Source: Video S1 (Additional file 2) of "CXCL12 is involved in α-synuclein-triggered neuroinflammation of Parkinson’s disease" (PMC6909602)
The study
The authors work on Parkinson's disease and ask how α-synuclein, the chemokine CXCL12 and its receptor CXCR4 relate to the behaviour of microglia. They use human post-mortem brain tissue, A53T α-synuclein mice, primary mouse microglia and the immortalised mouse microglial line BV-2.

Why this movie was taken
It is the live-imaging part of the work on cell movement, alongside Transwell assays that count cells crossing a membrane. It shows BV-2 cells incubated with CXCL12. Other culture experiments in the paper used recombinant mouse CXCL12 at 100 ng/ml; the dose for this movie is not stated, nor is the position of any CXCL12 source relative to the field. There is one panel, a grey image that appears to be transmitted light, with no fluorescent marker mentioned and no untreated control alongside. The printed scale bar is 50 µm. No clock is printed, and the frame interval and total duration are not given.

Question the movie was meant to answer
How do BV-2 cells behave over time in the presence of CXCL12, in shape and in position, and does any movement have a common direction?

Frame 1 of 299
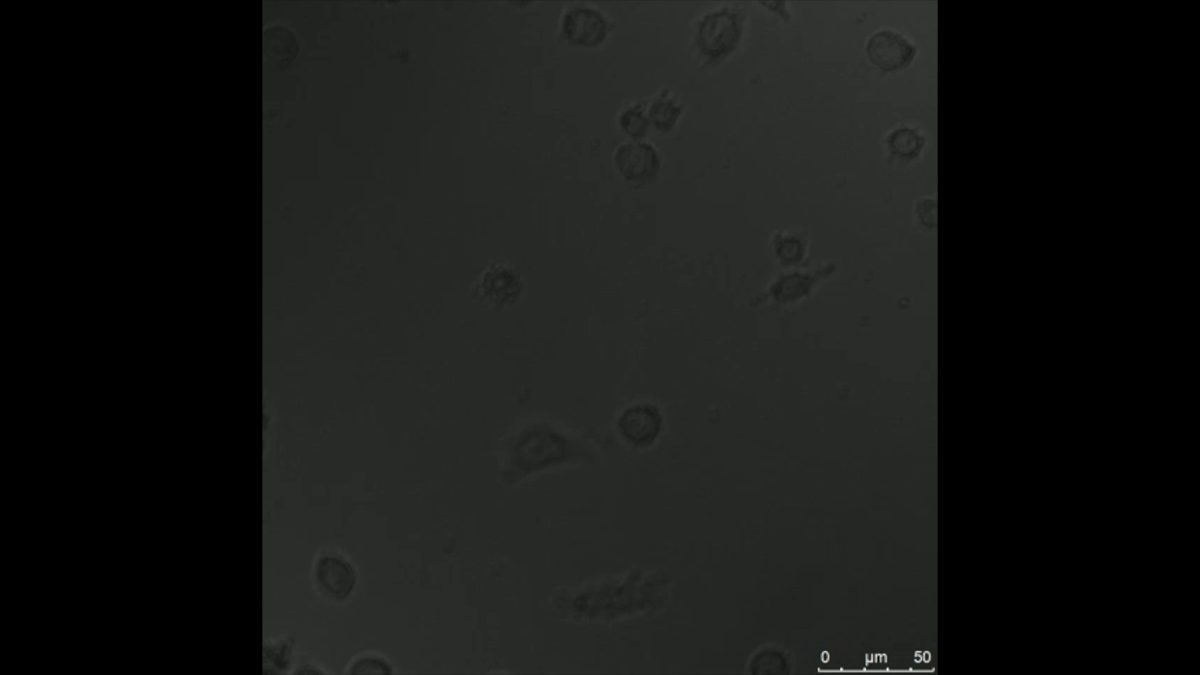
These are BV-2 cells, an immortalised mouse microglial line, sparsely settled on a flat surface with CXCL12 in the medium. Microglia are the brain's resident macrophages, and they crawl by pushing out actin-rich protrusions at the front, gripping the substrate and pulling in the rear with myosin. In other cells, CXCR4 bound by CXCL12 couples mainly to Gαi and triggers PI3K signalling (PMC4052746), which in migrating leukocytes feeds into actin assembly. A gradient can orient that machinery (chemotaxis), whereas uniform ligand may only raise motility in random directions (chemokinesis). The movie can test whether cells share a heading, but without a control it cannot assign their motion to CXCL12.

At the start the population is mixed and mostly compact. Many cells are round, about 12–20 µm across, some smooth-edged and others fringed with short projections, probably ruffles, filopodia or blebs, which suggests limited adhesion or recent plating. A few are more spread: one near the centre has a broad, thin skirt tapering toward a round neighbour, one bears processes at opposite ends, and one lies elongated over roughly 50 µm with a ragged margin. Another ragged cell is cut by the lower left margin of the field. Their long axes do not clearly align, so no shared polarity is evident yet, and a single frame cannot show who is moving.

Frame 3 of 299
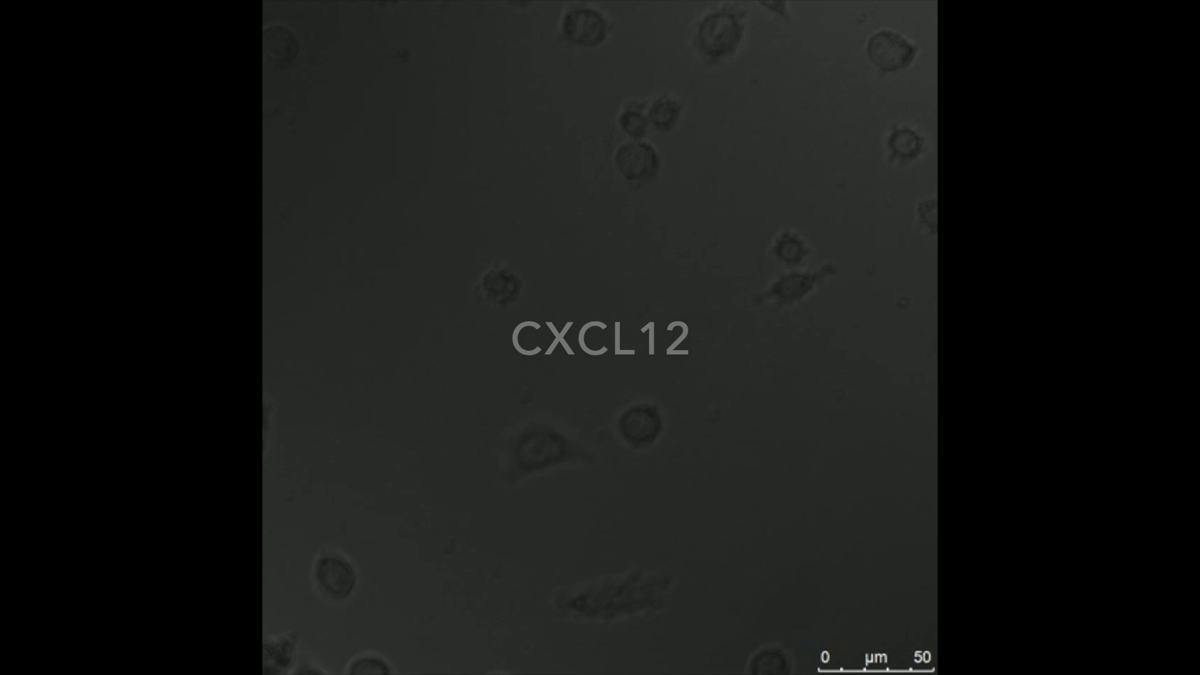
The cells are remodelling their edges without yet going anywhere. Over these two frame steps every cell body keeps its place to within about a micrometre or two, while the projections around several small round cells, such as the one above the bipolar cell and the isolated one left of centre, change in outline. Fast edge turnover on a stationary body fits actin-driven filopodia or ruffles that form and withdraw before adhesions hold them, though at this contrast some of the difference could be noise. The bipolar cell keeps both processes, and the broad, spread cell keeps its taper toward its round neighbour, so neither has visibly committed to a front.

The CXCL12 caption only names the condition and does not mark when ligand was added, so these frames cannot be read as before and after stimulation. No common direction has emerged, and the interval is too short to tell slow migration from none.

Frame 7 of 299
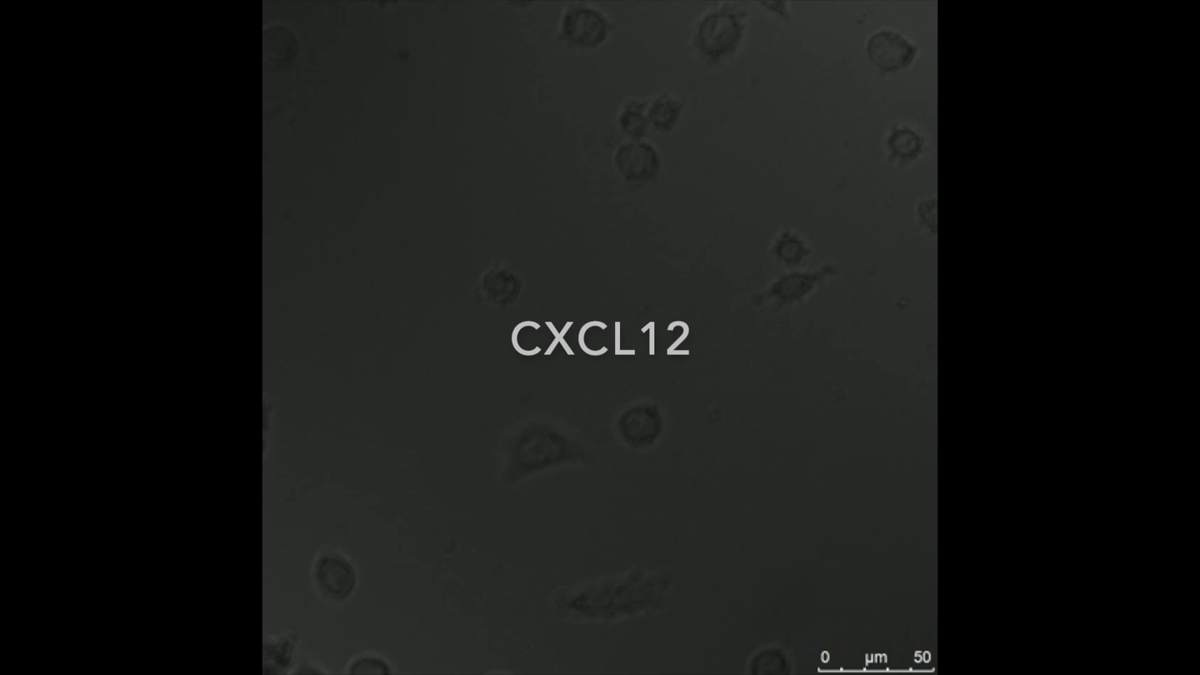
The BV-2 cells show no detectable change over these four frame steps, either in body position or in edge shape. The two small fringed cells touching their larger round neighbour keep the same projections, the bipolar cell keeps both processes, and the broad, spread cell keeps its taper. Only the caption brightens.

Filopodia and ruffles in living macrophages usually turn over within seconds to minutes, so such complete stillness, right after several fringes had changed together, suggests that a single recorded image is being held while the title fades in. It should not be read as quiescent cells, a lag before CXCL12 signalling, or a failure to respond.

For now the cells supply only a starting layout, mostly round with a few spread or elongated, against which later protrusion, displacement and any shared heading can be judged.

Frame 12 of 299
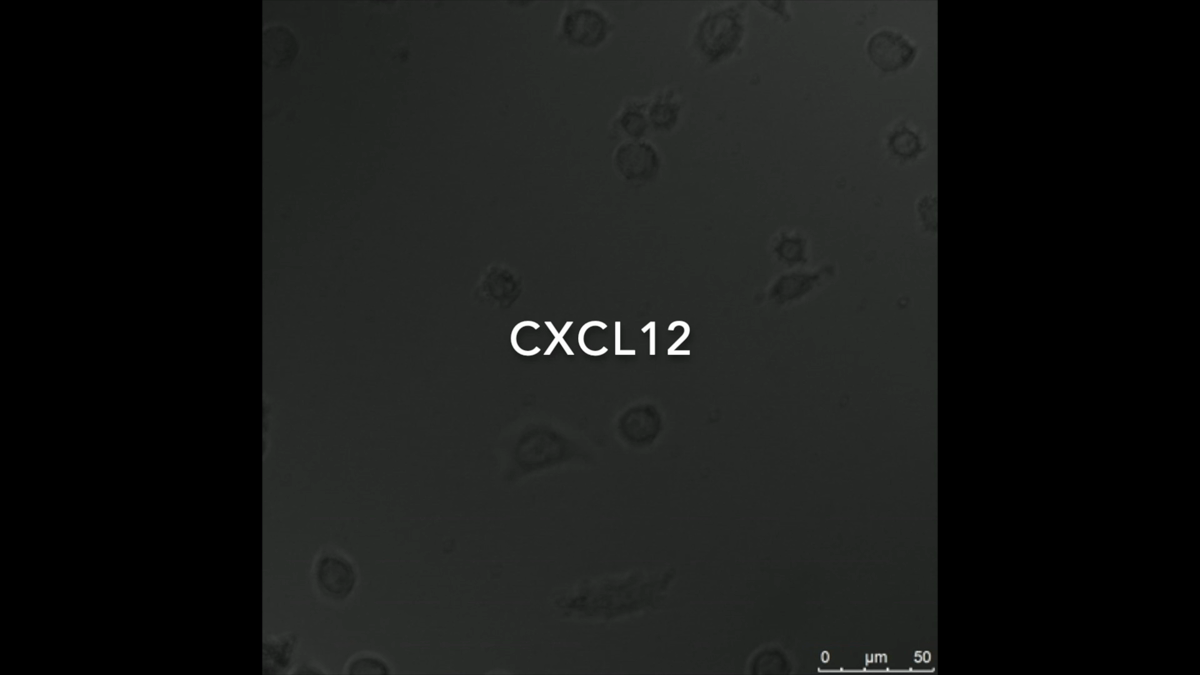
The BV-2 cells are reshaping their edges while their bodies stay in place. The bipolar cell thins the shaft of its process on the side facing the field centre until it nearly disappears, leaving a small bead only 1–2 µm from where the tip had been; it smooths that end of the body and keeps the opposite process. A tip that stays put while its shaft fades fits an anchored end whose cytoplasm has drained back, or a shaft lifted out of focus, more than a process withdrawn whole. The small cell above it now carries fewer, more distinct points, and the ragged elongated cell extends one end slightly. Such changes fit actin protrusions that assemble and are only partly stabilised by adhesion, with myosin probably helping retraction.

These changes appear together in one step after several unchanging frames, so each recorded image is probably held for several movie frames, which explains the stillness just before. The cells still share no heading, and nothing here ties the remodelling specifically to CXCL12.

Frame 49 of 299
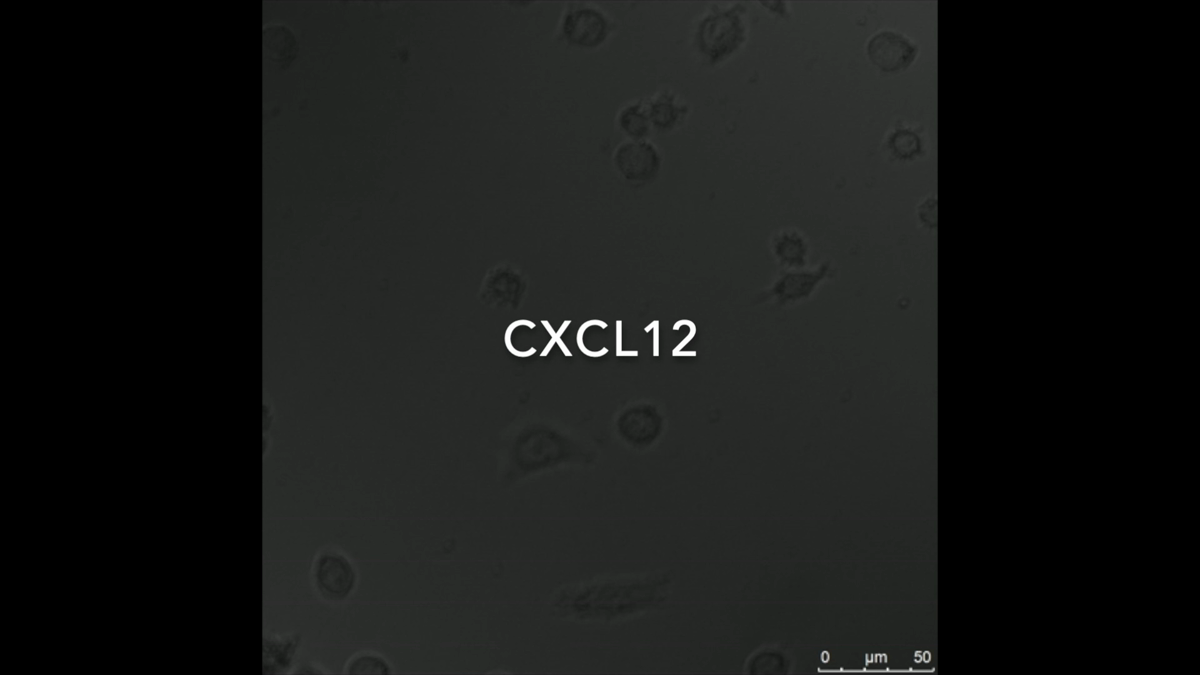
The BV-2 cells keep probing with short protrusions, but almost none turns this into travel. The bipolar cell regains a thin, continuous process on the side facing the field centre early in the interval and still holds it at the end, so the bead left there had probably kept its link to the body. Its opposite process meanwhile changes shape and ends as a broader taper. The cell is remodelling both ends, as if neither pole has won the competition for actin assembly and adhesion.

Elsewhere, the outer of the two small paired cells extends a projection away from its neighbours, while the round cell near the upper right corner loses a small bump on its underside and keeps its pointed outer margin. The isolated fringed cell left of centre shifts about 2 µm toward the bipolar cell, which could be early crawling or just a change of shape. The other bodies stay nearly in place, and protrusions point different ways. This is local exploration without a shared heading, and it could equally be basal behaviour without CXCL12.

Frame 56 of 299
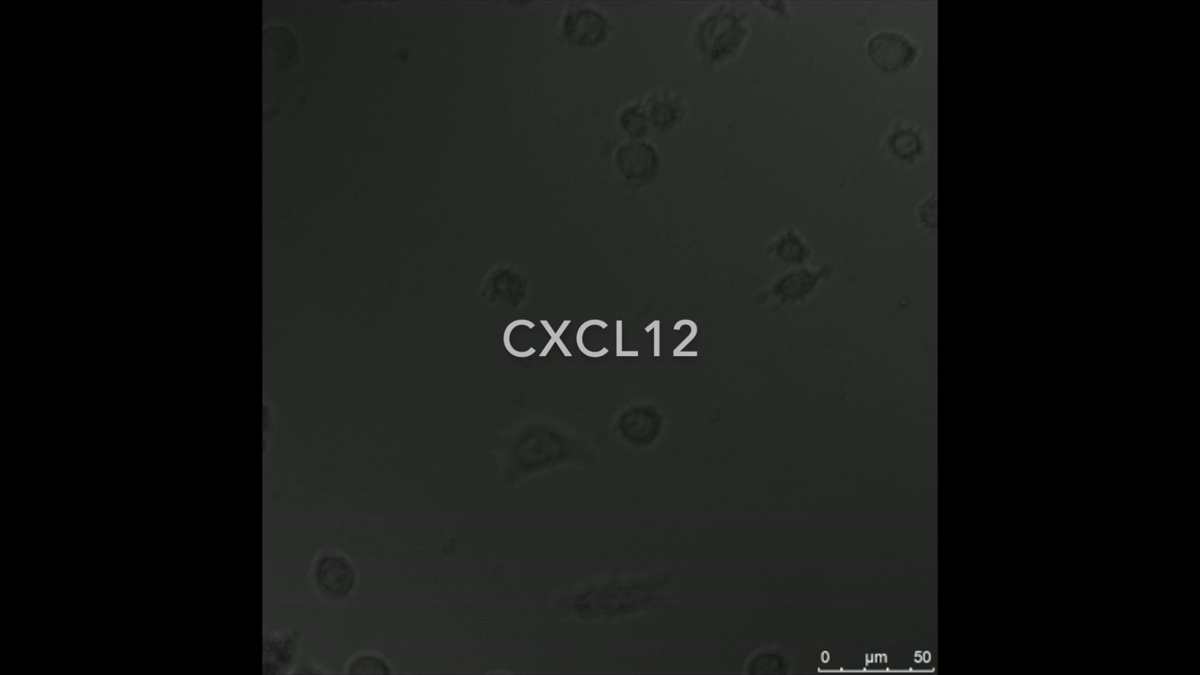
The BV-2 cells are still turning over short protrusions without moving their bodies. The outer of the two small paired cells has largely given up the single projection it had extended away from its neighbours, which shortens early in the interval and leaves finer spikes around its margin. The bipolar cell's process facing the field centre has become thinner and fainter, while its opposite taper persists. The small cell above it now has a clearer point on the side facing the field centre.

A dominant projection giving way to several short ones suggests that local actin assembly was not stabilised by adhesion or by a lasting internal polarity, though slight focus changes could alter how thin processes appear. The isolated fringed cell makes no further clear advance, so its earlier small shift has not developed into sustained crawling. Protrusion and withdrawal remain uncoordinated between cells, with no common heading so far.

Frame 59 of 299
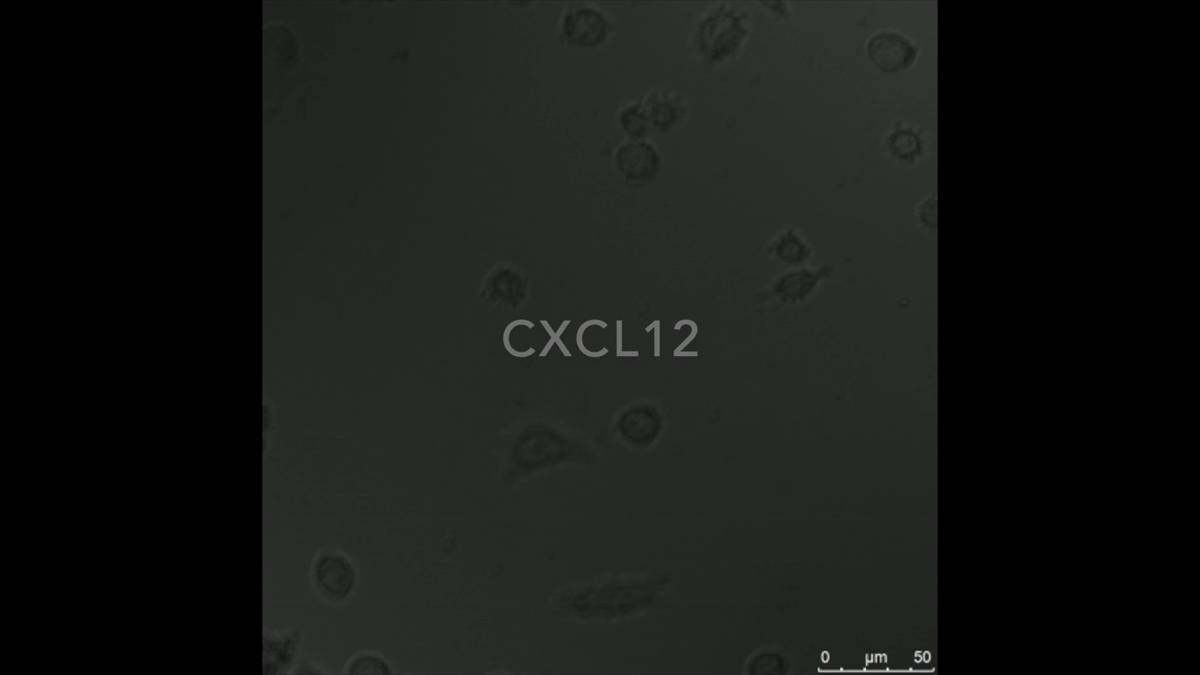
The BV-2 cells show no detectable change over these three frame steps. The isolated fringed cell left of centre keeps the same spikes, the bipolar cell keeps its thin inward process and opposite taper, and the small cell above it keeps its points. Bodies stay in place throughout, and only the caption fades.

Because the fine projections stay fixed along with the bodies, this interval most likely falls within a single recorded image held for several movie frames, as I inferred earlier, so it is not evidence that actin turnover has paused. The fading title also does not mark CXCL12 being removed or its effect ending. The picture so far is unchanged: local, uncoordinated probing, little net displacement and no shared heading.

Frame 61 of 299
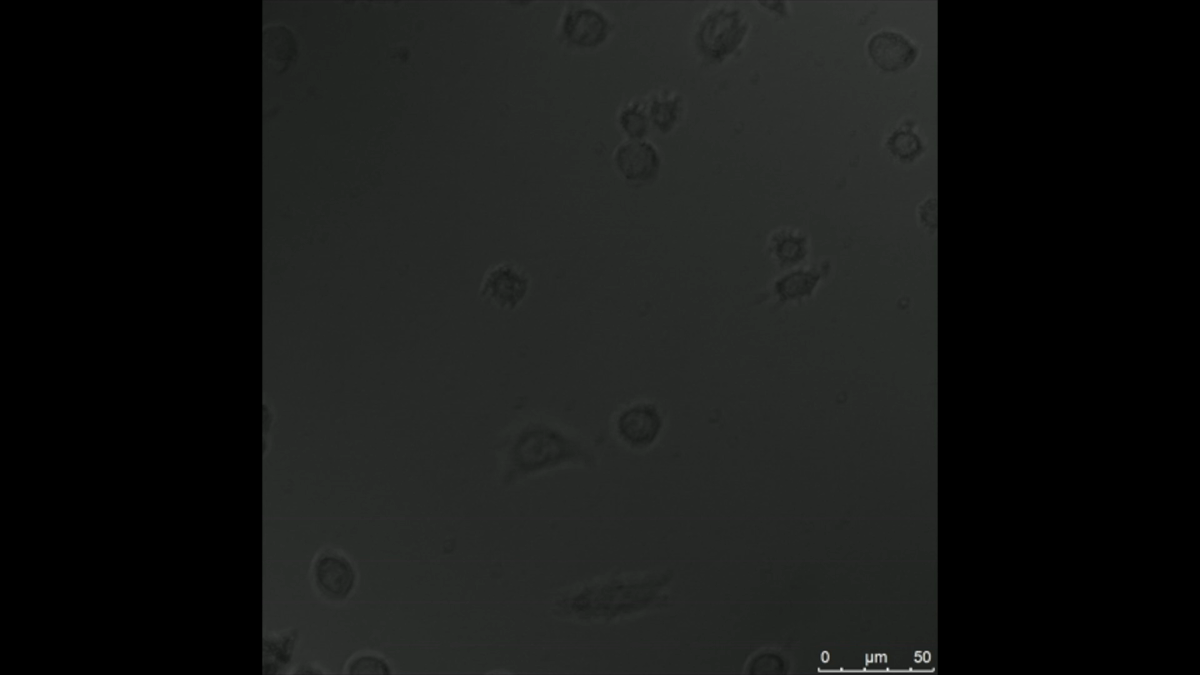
The BV-2 cells renew their edge protrusions in a single step while their bodies stay in place. The small cell above the bipolar cell loses its sideways points and now carries fine spikes mainly on the side away from that neighbour. The outer of the two small paired cells draws in some of its outward spikes and becomes more angular. The small fringed cell near the right margin raises a short knob. The bipolar cell narrows its opposite taper, which now ends in a small knob, but still keeps a faint inward process, so neither end has clearly won.

All these changes arrive together after unchanged frames, which supports the idea that each recorded image is held. Replacing spikes at new sites suggests that actin assembly is being restarted around the edge, probably without adhesions strong enough to pull the body forward. The new projections point different ways, so there is still no shared heading and no sign of a CXCL12 gradient being read.

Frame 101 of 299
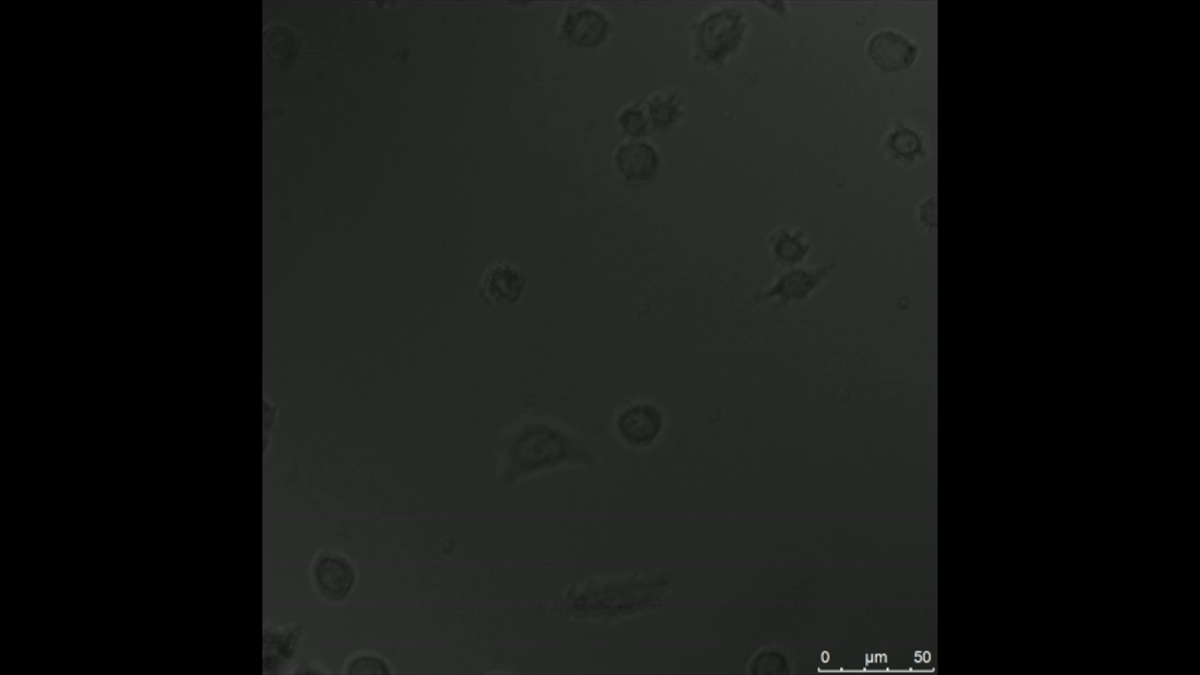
Most BV-2 cells keep rebuilding their protrusions in place, but the ragged cell at the lower left margin is crawling. It advances about 3 µm here, upward along that margin with its pointed corner leading, and now lies roughly 6–7 µm from its starting place while round cells beside it hold still. A body that follows its leading edge step after step suggests that this cell's front gains adhesion and its rear lets go, unlike its neighbours.

The bipolar cell late in the interval thickens its inward process into a pointed taper, while its opposite end sharpens and loses the knob. With both ends extended again, it probably has two competing sites of actin assembly and adhesion, not a front and a rear.

The small cell above it replaces many fine spikes with fewer, coarser points. The outer paired cell regains spikes facing away from its neighbours, and the cell near the right margin gives up its knob. The isolated fringed cell loses most spikes on the side facing the bipolar cell. The broad cell's taper looks clearer, but its body stays put. One travelling cell does not make a shared heading, and CXCL12's contribution cannot be isolated here.

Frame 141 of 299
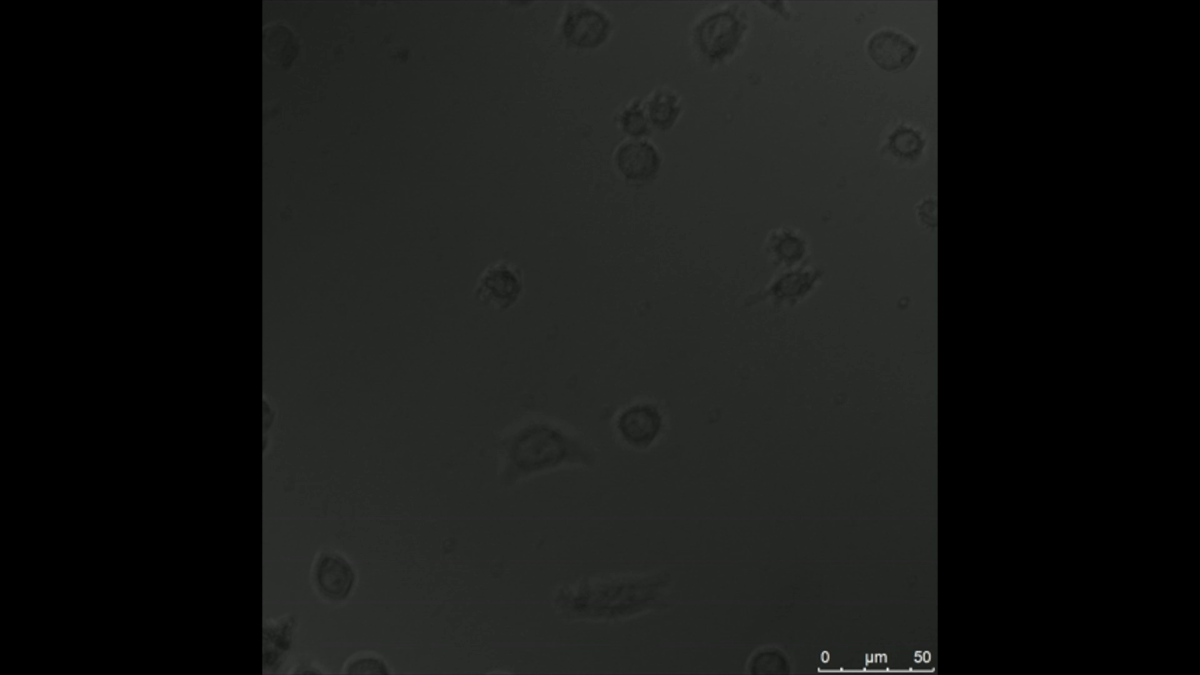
The ragged cell at the lower left margin keeps crawling, gaining another 3 µm or so upward along the margin, while its neighbours explore without travelling. Its repeated advance on the same course suggests a front that stays polarised, whereas the asymmetries elsewhere are brief.

Early in the interval, the outer paired cell pushes out a rounded knob away from its neighbours, holds it for a while, then takes it back and ends compact with short spikes. The knob could be a pressure-driven bleb or an actin-filled protrusion; transmitted light cannot tell which.

The bipolar cell's inward process thins and looks beaded, then lengthens into a fine strand whose tip lies about 5 µm beyond its earlier reach, while its opposite end becomes shorter and blunter. Its body shifts only 1–2 µm the same way, so the strand looks like a new probe, though no anchoring can be seen.

The isolated fringed cell shifts about 2 µm away from the bipolar cell, opposite to its earlier displacement, then stays there. Nearby round cells hold position, so stage drift is unlikely; this looks like back-and-forth wobble. There is no shared heading, and CXCL12's role remains untested here.

